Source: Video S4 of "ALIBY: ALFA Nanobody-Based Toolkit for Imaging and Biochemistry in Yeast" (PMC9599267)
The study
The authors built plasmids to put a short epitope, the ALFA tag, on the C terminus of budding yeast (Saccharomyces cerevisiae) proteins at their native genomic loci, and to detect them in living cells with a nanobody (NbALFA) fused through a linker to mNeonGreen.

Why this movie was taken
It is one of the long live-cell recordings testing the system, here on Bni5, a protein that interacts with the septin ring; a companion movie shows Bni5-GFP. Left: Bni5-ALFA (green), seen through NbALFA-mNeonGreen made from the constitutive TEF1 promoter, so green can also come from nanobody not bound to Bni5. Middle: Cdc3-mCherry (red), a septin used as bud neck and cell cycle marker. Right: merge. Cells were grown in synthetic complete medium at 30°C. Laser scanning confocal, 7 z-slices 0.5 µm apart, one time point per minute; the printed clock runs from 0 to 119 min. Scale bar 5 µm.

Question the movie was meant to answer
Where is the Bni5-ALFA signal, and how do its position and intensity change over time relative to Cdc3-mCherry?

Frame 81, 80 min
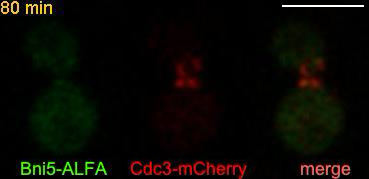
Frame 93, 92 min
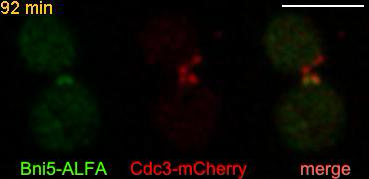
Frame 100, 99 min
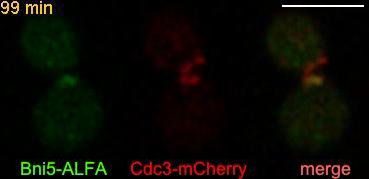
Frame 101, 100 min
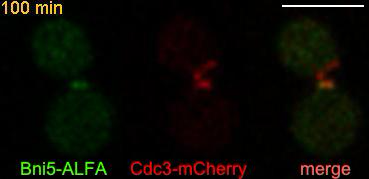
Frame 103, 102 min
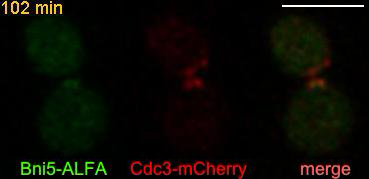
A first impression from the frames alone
Bni5 returns to the mother's septins only, and stays there while the daughter's persistent septin ring remains negative. Seen: after the daughter swings aside, nanobody signal builds over the mother's Cdc3 (faint at 80-81 min, clear by 85-88 min) and persists with fluctuations to 119 min. The daughter's Cdc3 is visible throughout and its cytoplasm contains nanobody, but no local Bni5 enrichment appears. Established: mothers usually begin the next cycle before daughters, and haploids bud beside the last division site. Inference: septin presence alone does not recruit Bni5. The cue could be a new septin site, a modified septin state, or a mother-specific G1 regulator. The companion Bni5-GFP cell shows the same asymmetry in the notes, so the tag alone is an unlikely cause.

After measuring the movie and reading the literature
Bni5 joins the mother's new septin ring
In the two dividing yeast cells filmed, the protein Bni5 came back on the mother's side only, most likely because the mother was already building the septin ring for her next bud while the daughter still carried a left-over ring that no longer held Bni5.

Septins form a collar at the yeast bud neck, split into two rings at cytokinesis, and later give way to a new ring where the cell buds next. Bni5 binds the collar. The first reader saw it come back on the mother's side only and proposed that septin alone does not recruit it.

What cannot be tested here comes first. No G1 marker was filmed, no daughter was followed to her next ring, and only two cells exist. The cause of the asymmetry is therefore inference.

The observation holds in 2 of 2 cells. In the Bni5-ALFA cell the mother's septins read 53.9±8.4 after 85 min and the daughter's 14.3±3.3, equal to the 15.3±2.4 of empty split rings; 35/35 against 0/35 frames exceed that baseline. At the mother's Bni5/Cdc3 ratio the daughter should have been clearly positive. In the Bni5-GFP cell the mother's new ring averages +134, the daughter's -4.5, 0/31 frames reversed. Bud4 shows that daughter rings can be seen. Nanobody does not mark split septins in the Myo1-ALFA cell (0/24 frames) and is diffuse without a tag. The claimed start at 80-81 min is at the noise; half-rise is 83 min.

"Returns to the mother's septins" needs correcting. Both split rings are negative beforehand, the mother's included. In the GFP cell a new Cdc3 spot grows beside the mother's old ring, and Bni5 fills that spot only. The old maternal segment never turns positive in 21 frames, but only 7 of these overlap with Bni5 loading, and it is dim by then. This favours new ring versus old ring over mother versus daughter. In the ALFA cell the two are not resolved: maternal Cdc3 brightens and narrows only modestly (23 to 18 px). No clear bud appears by the end of either movie, which sits uneasily with a normal bud-site ring. A mother-specific regulator is not needed, but not excluded.

That septins alone do not hold Bni5 was known: it leaves before they split. The source text passes over the return in the passages read, while Fig 3b's last ALFA panel shows it, and Fig 3f's single neck ROI leaves it out. PMC12591035 describes Bni5 arriving at the new bud site, C-terminal GFP about 12 min after septins; the GFP cell here gives 12 min. The ALFA cell's roughly 4 min is a one-cell lead, partly read by eye. What remains new is a side-by-side picture of an expected event.

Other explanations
1. Bni5 rebinds the mother's OLD ring through a mother-specific factor, about 15%. For: not separable in the ALFA cell, where the band narrows only modestly. Against: in the GFP cell the old maternal segment stays negative, though only 7 frames overlap with Bni5 loading. A mother-specific regulator acting on the new ring is not excluded by anything here.
2. Daughter ring too dim or out of focus, about 2%. Against: +19 to +24 expected, about -12 seen; GFP +59 expected, -4.5 seen; Bud4 shows such rings.
3. Nanobody or tag artefact, about 2%. Against: repeats with Bni5-GFP; no nanobody on split septins in Myo1-ALFA, 0/24 frames; untagged NbALFA-mNG control is diffuse in Fig S1d, although that panel carries no septin marker and no new septin ring without a tag was filmed.
4. Red bleed-through, under 1%. Against: the same bright ring has no green at 60-77 min.

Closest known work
Nearest, PMC12591035 (opened, passages), J Cell Biol 2025. Same: Bni5 leaves before ring splitting and is recruited at the new budding site; N-terminally tagged Bni5 arrives with septins, C-terminal Bni5-GFP about 12 min later, by way of Elm1. Left over: I found no direct side-by-side with the daughter's old ring in the passages read; that is a corollary of the published rule.
PMC3730058 (opened, passages): septins move from the old ring to a new neighbouring site. Same for septins; no Bni5 in the passages read.
PMC11433133 (opened, passages): split rings persist in mother and daughter until the next cycle; Bni5 recruits Myo1 to ring and collar except during cytokinesis. Same rule.
PMC8656427 (opened, passages): Bni5 on the hourglass before cytokinesis.

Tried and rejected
Polar kymograph around the mother: centre unstable, not used. Automatic mother/daughter split: in GFP it counted caption pixels and gave a false positive daughter (+120); in ALFA it gave 2 frames with daughter above mother, with the mother's red dropping in some frames, a sign of mis-split; replaced by fixed and tracked ROIs. Automatic Cdc3 half-rise in ALFA: meaningless. First single-frame widths suggested strong narrowing (to 13 px); measured on every frame it is modest, 23 to 18 px median. Search for a bud: none clear. Not possible with these files: G1 marker, ace2 mutants, following daughters, more cells.

